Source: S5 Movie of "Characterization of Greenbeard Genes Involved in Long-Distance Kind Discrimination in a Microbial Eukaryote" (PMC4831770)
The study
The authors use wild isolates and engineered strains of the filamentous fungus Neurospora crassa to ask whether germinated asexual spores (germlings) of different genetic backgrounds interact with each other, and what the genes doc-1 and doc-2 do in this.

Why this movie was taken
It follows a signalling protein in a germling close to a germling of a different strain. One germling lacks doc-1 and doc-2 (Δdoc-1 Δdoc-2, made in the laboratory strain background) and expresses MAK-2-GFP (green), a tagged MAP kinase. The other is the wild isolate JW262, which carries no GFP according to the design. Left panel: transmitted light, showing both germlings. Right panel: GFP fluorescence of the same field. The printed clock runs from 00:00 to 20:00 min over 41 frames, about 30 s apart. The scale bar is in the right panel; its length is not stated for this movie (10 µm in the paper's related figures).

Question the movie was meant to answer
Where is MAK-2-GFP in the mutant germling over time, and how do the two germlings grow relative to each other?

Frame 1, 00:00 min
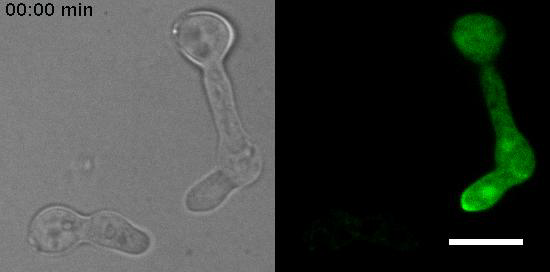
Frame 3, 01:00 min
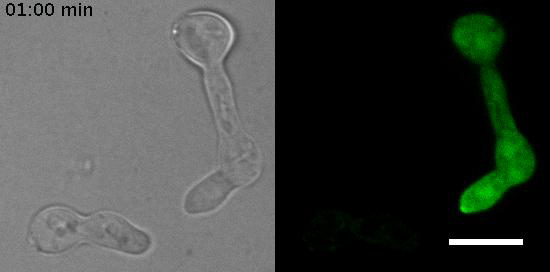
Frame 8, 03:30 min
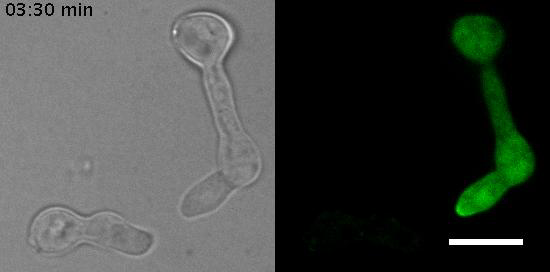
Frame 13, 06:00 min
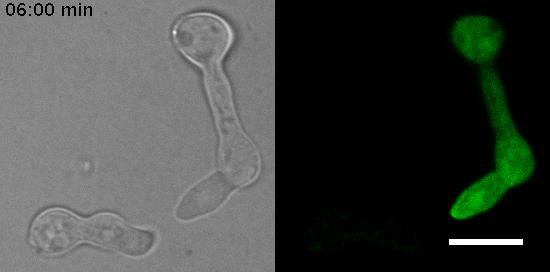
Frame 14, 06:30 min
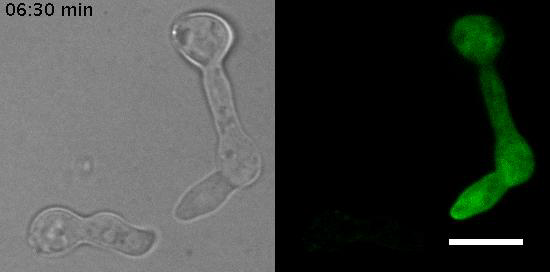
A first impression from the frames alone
Tip MAK-2 recurs about every 3.5 to 4.5 minutes at one tip, about half the commonly given full cycle. Seen: strong cortical MAK-2-GFP at 00:00, about 04:30, 08:30-09:00 and 12:00-12:30, with low phases near 06:00 and 15:00. Known from the sources cited in the notes: a full cycle at one tip of a compatible pair is usually about eight minutes, although three to five has also been reported. Inference: loss of DOC-1/DOC-2 may shorten the cycle, JW262 may answer at a different rate, or MAK-2 may return on both half-cycles (sending and receiving) in this pair. The last option would mean the normal exclusion of MAK-2 from one phase is lost. The focus change at 07:00 affects amplitudes more than the timing of the maxima.

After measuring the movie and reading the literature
Fusion signal pulses faster than the stated cycle
In one mutant Neurospora germling growing towards one wild isolate, a signalling kinase brightened at the same cell tip about every 4 minutes before contact, roughly half the 8-10 minute cycle the authors give for their standard strain; why is not known.

What is missing comes first. There is no MAK-2-GFP movie of a wild-type, JW262 or mutant self pair, no SOFT channel in this cell and no frame metadata. The cause of the short cycle is therefore untested, and the pulse itself is counted in one germling.

Homing Neurospora germlings take turns: the MAK-2 complex sits at one tip while SOFT sits at the other, then they swap. The source paper gives 4-5 min per swap and 8-10 min per full cycle at one tip.

In this germling MAK-2-GFP at the tip peaks at 00:00, 04:30, 08:30 and 12:00-12:30, with lows at 02:30, 06:30 and 11:30. That is four maxima and three intervals of 4-4.5 min. A bright subapical spot, probably a nucleus, pulses in phase (r=0.77), while tube and conidium do not follow. The spot gives p=0.004-0.006 against autocorrelated noise and cortex plus spot p=0.011-0.017.

Several measurements are less kind. Cortex alone gives p=0.05-0.08 and the cytoplasm-corrected ratio 0.15-0.24, in a window chosen after seeing the trace. Over the whole movie p=0.60, since pulsing fades after contact. The shaft shares part of the rise, the conidium dips slightly at two of the maxima, and an earlier tip ratio was irregular. The maxima are real features of the recording; strict periodicity is moderately supported.

S3 Movie, with a similar measurement, gives mostly 9-10 min for SOFT and DOC-1, as the authors report, so the method does not impose 4 min.

The paper contains part of this. Fig 6B plots another pair of the same kind with peaks 5-6 min apart and names S5 Movie the second example, without comment on period. Thus 2 of 2 communicating mutant/JW262 examples are short, one measured and one read by eye. Loss of DOC-1/DOC-2 alone is an unlikely cause: SOFT intervals in mutants were not shorter (n=4 versus 3).

The most economical reading is natural variation, since 3-5 min is stated for HAM-5/MAK-2 in ordinary germlings, though that may mean the swap. A frame-interval error would fit too: doubling the clock restores about 8 and 10.6 min, and S3's stamp of 1 min disagrees with Methods. An effect of the foreign partner, or MAK-2 firing in both phases, remains possible.

Deciding experiment: MAK-2-GFP with SOFT-mCherry in mutant/JW262, mutant/mutant and wild-type pairs on one slide with recorded times. SOFT between every two MAK-2 peaks means a fast cycle; SOFT between alternate peaks means phase exclusion is lost.

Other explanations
1. Clock or frame-interval error, about 20%. For: doubling gives about 8 min here and about 10.6 min for Fig 6B, both near the stated norm; tip speed here is 0.28 um/min if the bar is 10 um, against about 0.1 um/min by eye in S3; S3 is stamped at 1 min while Methods say 30 s. Against: printed clock, Fig 6 axis and Methods agree on 30 s. Untestable without metadata.
2. The mixed pairing shortens the cycle, about 12%. For: 2 of 2 examples short. Against: no matched MAK-2-GFP control pair; both examples could share conditions.
3. Focus tilt, segment-wide brightness change or chance, about 10%. For: shaft shares the rise, conidium dips opposite, ratio p=0.15-0.24, whole-trace p=0.60. Against: ratio peaks persist, spot/cytoplasm also peaks at 4.5, 8.5, 12.5, tube and conidium vary three times less.
4. MAK-2 returns in both sending and receiving phases, about 8%. For: spacing near half of 8-10 min. Against: 8-9 min power only 0.10-0.15 versus 0.55 at 4 min, which is weak because equal pulses would look the same. No SOFT channel: untested.
5. Loss of DOC-1/DOC-2 alone shortens the cycle, about 3%. Against: SOFT interval not different (n=3 CG1, n=4 mutant; mutant mean is longer).

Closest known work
Nearest: PMC4831770 (source, opened): Fig 6B plots the same pairing with 5-6 min spacing. New here: only the measured 4-4.5 min spacing of S5 Movie, the in-phase subapical spot, and the remark that both are shorter than the stated 8-10 min.
PMC4239118 (opened, passages): HAM-5, co-localised with MAK-2, 'oscillation period' 3-5 min in ordinary germlings. Same timescale, no doc deletion or JW262; per tip or tip-to-tip is unclear.
PMC4238974 (opened, passages): about 8 min per tip, 4 min exchange; MAK-2 in nuclei.
PMC6987382 (opened, passages): 8-10 min per tip. PMC6455062 (opened, passages): about 4 min on, 4 min off.
PMC13075794 (opened, passages): EOP-1 about 8 min even in lone germlings, so a cell-autonomous rhythm exists.
PMC10522335 (opened, passages): Arthrobotrys SofT/MakB about 2 min; MakB in nuclei; both in phase in lone hyphae. Another species.
PMC13557503 (opened, passages): Sordaria DOC1/2; cites 3-6 min waves in Neurospora; no DOC-dependent period in passages read.
Not read: Fleissner 2009 (PMC2780775, not available) and Serrano 2018 (not found by search); either may report the range.

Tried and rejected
Tests that could not be run: matched MAK-2-GFP control pairs, SOFT in the same cell, true frame times, S1 Data.
Whole-field lamp or display change: rejected, since tube and conidium do not follow the tip. Segment-wide change or focus tilt: not fully rejected. Saturation: affects peak height at a few pixels. Duplicates or splices: none seen; focus jump at frame 15. Tip speed against MAK-2: r=0.25, not used because the mask edge depends on brightness. The tip-to-subapical ratios of a check were irregular and count against a clean oscillator. JW262 growth phase was not measured.

